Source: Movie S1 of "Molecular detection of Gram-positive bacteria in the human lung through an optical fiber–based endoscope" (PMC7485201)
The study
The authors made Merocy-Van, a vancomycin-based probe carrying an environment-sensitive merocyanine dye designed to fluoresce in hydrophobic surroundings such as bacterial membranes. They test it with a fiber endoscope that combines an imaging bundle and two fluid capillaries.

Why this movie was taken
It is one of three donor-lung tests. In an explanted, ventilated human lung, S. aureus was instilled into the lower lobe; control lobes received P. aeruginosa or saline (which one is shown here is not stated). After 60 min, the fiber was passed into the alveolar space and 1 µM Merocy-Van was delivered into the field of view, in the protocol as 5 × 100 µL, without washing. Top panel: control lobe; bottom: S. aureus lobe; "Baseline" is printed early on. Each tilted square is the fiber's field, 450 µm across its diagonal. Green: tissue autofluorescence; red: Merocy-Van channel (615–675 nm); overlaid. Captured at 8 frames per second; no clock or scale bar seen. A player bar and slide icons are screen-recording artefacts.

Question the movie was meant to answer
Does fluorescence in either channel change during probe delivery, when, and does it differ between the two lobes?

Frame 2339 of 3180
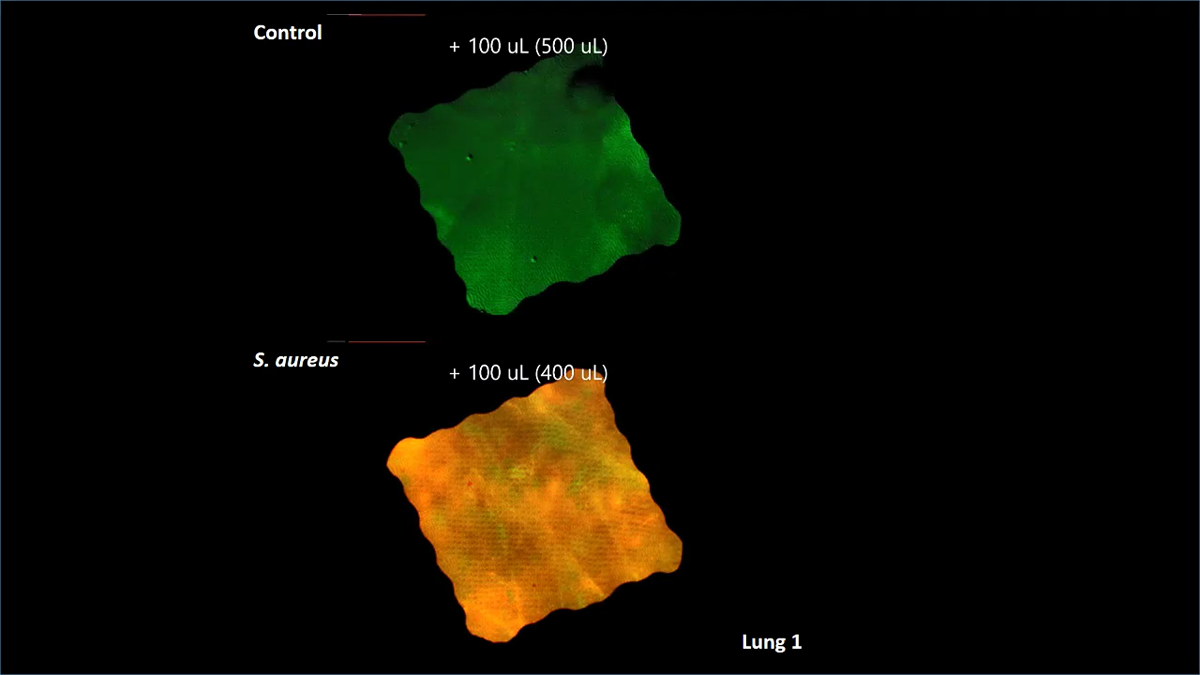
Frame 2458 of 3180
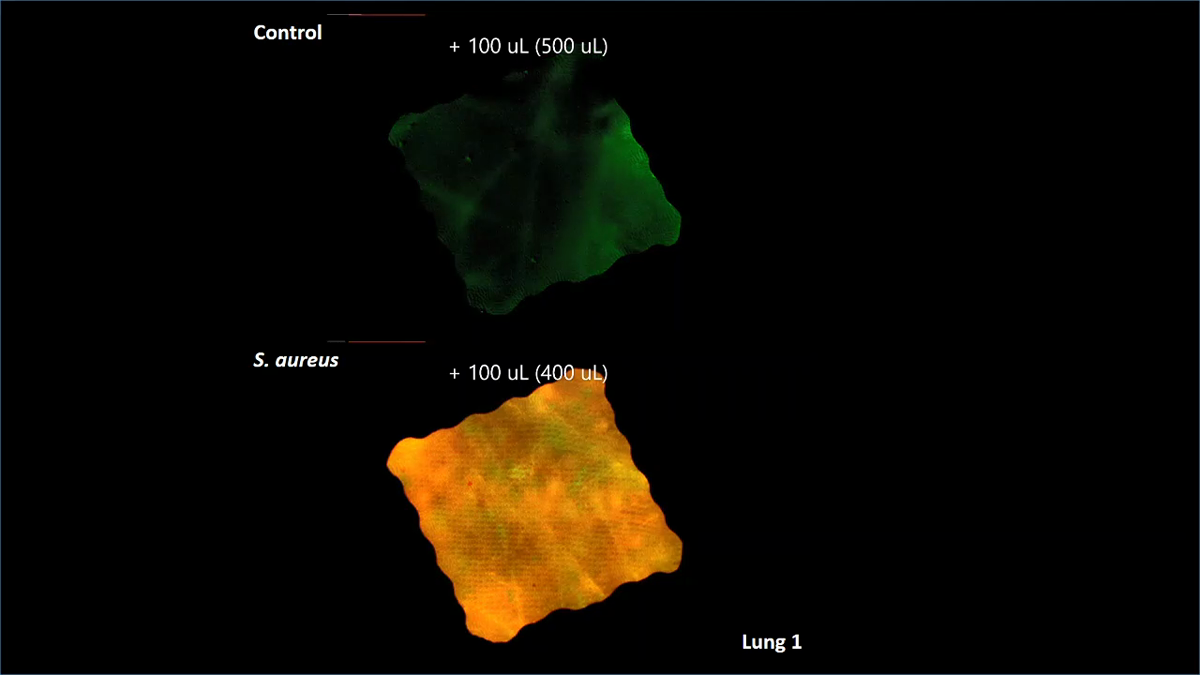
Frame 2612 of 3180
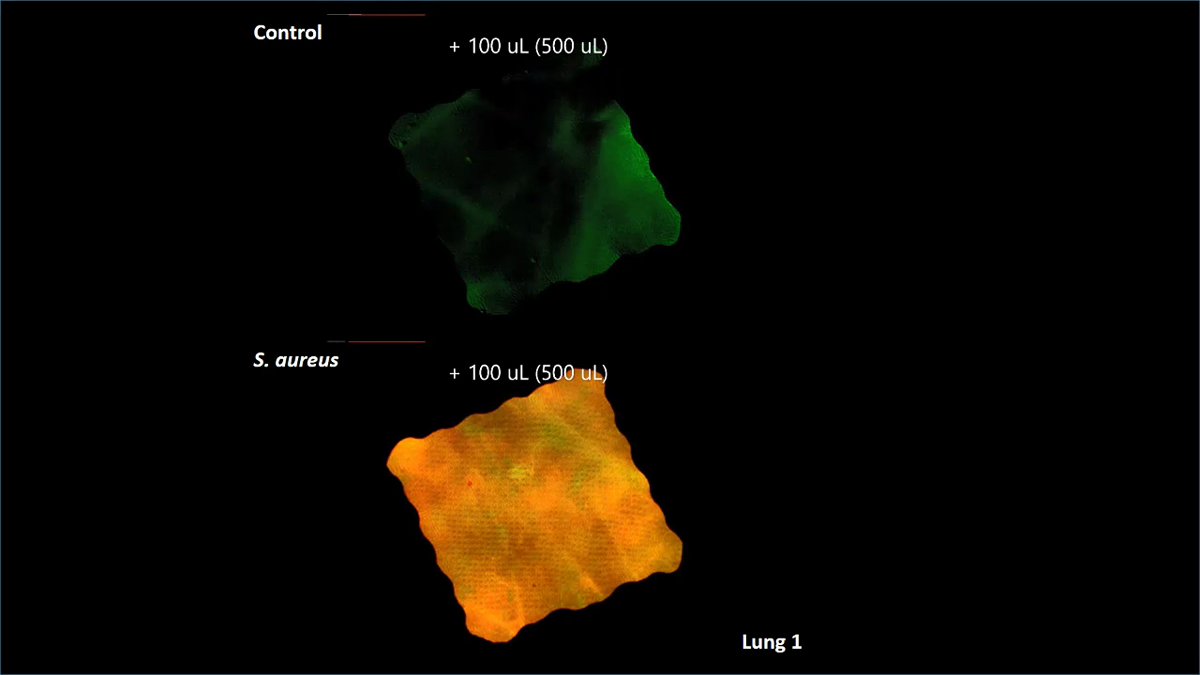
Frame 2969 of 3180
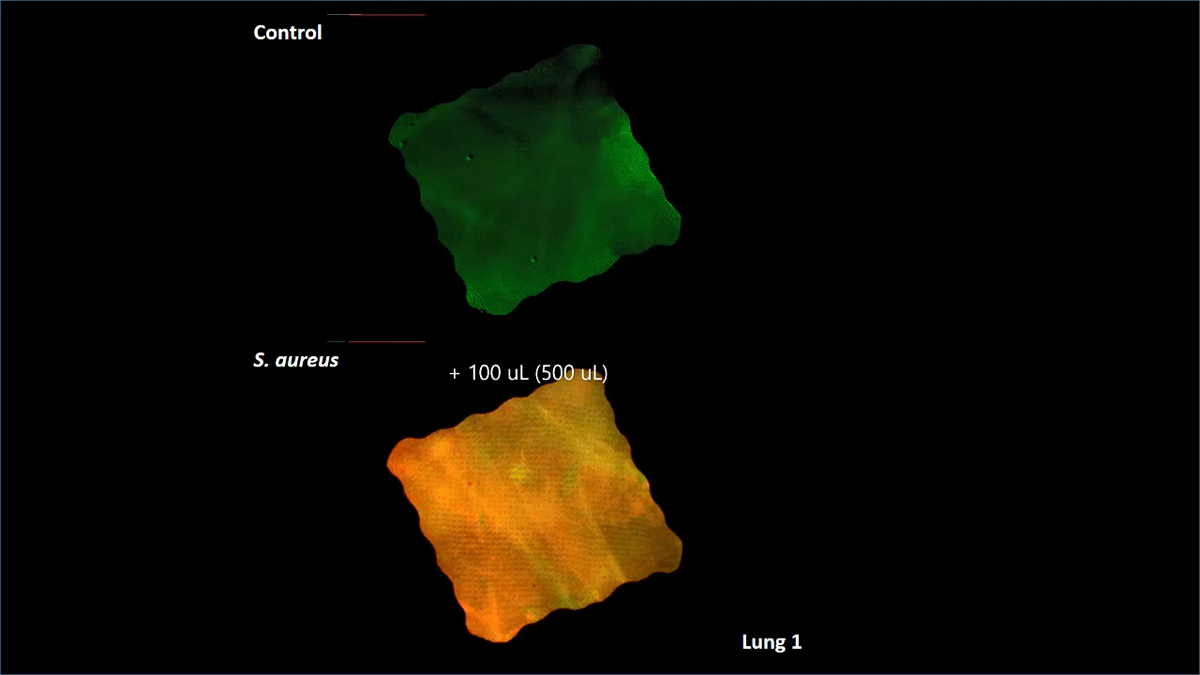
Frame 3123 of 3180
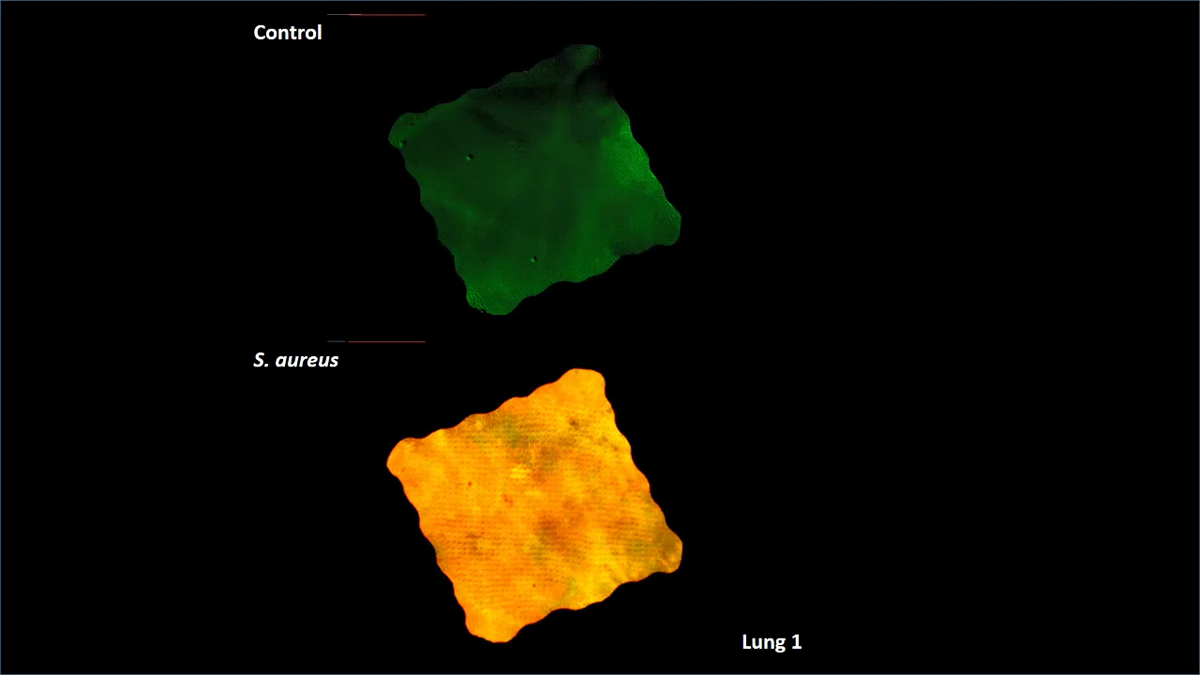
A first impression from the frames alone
The probe-bearing layer leaves and returns as if it were one coherent, displaceable material. Frames: under the fifth dose the haze brightens sharply by 2855, thins unevenly by 2969 to reveal long strands, and is bright and mottled again by 3033 and 3123. Small dark specks lie near the same upper edge before, during and after the thinning. Inference: recovery in well under a hundred frames and specks in similar places fit a layer moving away and back (mucus, a loose bacterial film, a fluid sheet or a deeper wall) better than dye washing out and rebinding. After a long still period this may be the site's first breath-like excursion, perhaps because accumulated fluid reopened the unit. Only one clear excursion was recorded, so a tip movement or an injection pulse is also possible.

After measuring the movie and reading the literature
Glowing lung view slips away, partly comes back
Once, late in one recording, the bright stained view of the infected lung shifts, dims and partly returns within seconds, more likely because tissue and fibre tip moved relative to each other than because dye came off and re-attached, though what drove the movement is unknown.

The cause cannot be tested here: there are no ventilator, pump or handling records, and the event happened once. What is seen is solid. After a still spell under the fifth dose, the infected lobe's field brightens from 2803, dims to 2959 and is bright again by 3001. Red goes 236, 178, 235, a lower bound because many pixels are clipped. The right side thins most. No clip join lies inside.

Does the same material come back? Partly, in this 1 event. Across the dip 34-45% of patches agree on one shift, against 0-6% for unrelated frames in the narrow search and 8-21% in the wide one. A dark speck is found in 88% of frames before, none during and 81% after the dip, and in 0 of 249 quiet frames; it reappears about 6 pixels from where it was lost. Return is incomplete, and the dim frame itself shares some of the later pattern. The scene before 2803 at first slid; its later fate is not resolved, since matching fails at long lags even in quiet footage. Displacement fits this; dye release and rebinding in about 1.3 s does not.

What moved is inferred. If a stained film had slid off fixed tissue, autofluorescence should stand out. Instead red falls to 0.83 and green to 0.86 in unsaturated pixels, with the ratio near 0.60. This favours tissue and contents moving relative to the tip, but weakly: much green may be probe bleed-through.

The other movies give mixed support. In Lung 2 all 4 tested dips are followed by the same pattern, every 144-164 frames, about 5 s, matching the stated 12 breaths per minute. In Lung 3 red goes and returns 9 of 9 times, but 0 of 6 tested returns bring back the pattern. Control lobes dip too. So breathing can do this in Lung 2; in Lung 1 no breath rhythm was found, and the two dips are 79 frames apart. 'First breath' is untested.

Fig. 3h stops before this clip. Figs. S5 and S6 could not be opened, so S5 may plot it. Motion in fibred imaging of ventilated lungs is already described (PMC6485003). What is left is one measured example, a caution that short swings in such traces may reflect tip-tissue position as well as probe signal.

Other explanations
1. A separate probe-bearing film (mucus, bacterial mat, fluid) sliding over tissue: about 15%. For: speck and mottling go and partly return; strands show at the dip. Against: green/red stays 0.60, 0.60, 0.61 at 2899, 2959, 3001 (baseline 2.6), so no unmasking seen; dip strands do not match those at 700-1950 (best r 0.10-0.16). Weakness: much of this green may be probe bleed-through and red is clipped (only 9,575 of 38,007 pixels were usable), and matching fails at long lags even in quiet footage (2000 vs 2400: 6-8%), so neither test excludes a film.
2. Dye washing out and rebinding: about 3%. Against: recovery in about 36 frames (2965-3001, near 1.3 s) with displaced structures returning.
3. Injection pulse as driver: untested. The clip starts at 2485, the event at 2803; pump timing unknown. It would be a cause of displacement, not a rival to it.
4. First breath-like reopening of the unit: untested; one event, and its timing does not fit a single breath.
5. Splice or display artefact: under 3%. Structures move continuously and no join is there.

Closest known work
Nearest, PMC6485003 (passages opened): fibred imaging in ventilated human lung; says targets move rapidly and motion artefacts were apparent in many data sets. Same kind of event; it has no topical probe whose signal leaves and returns. PMC12251131 (passages opened): breathing or fibre handling causes scene changes in lung endomicroscopy; lifetime imaging, mostly registration. PMC6557859 (passages opened): bacterial probe in ventilated lung with redundant frames removed; no returning field. PMC9951616 (passages opened): similar ventilated lung model; no match. Source PMC7485201 opened. Left as new: only the measured example, one event, of a stained field leaving and partly returning.

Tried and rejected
Claim that the scene before 2803 is lost: withdrawn. 2773 matches 2851 with 39% of patches at (-6,-6) px, and 3007/3031 weakly (16%, about 21 px left, within the null range of 8-21%); the method also fails on quiet long lags. So it slid at least at first; later fate unknown.
Zero-shift correlation (2899 vs 3031, r = 0.31) understated return; shift-tolerant matching showed it.
Lung 3 as a repeat of pattern return: came out negative.
Defocus: mid-scale contrast 0.0705 to 0.0608, not decisive.
Breath rhythm in quiet Lung 1: none found.

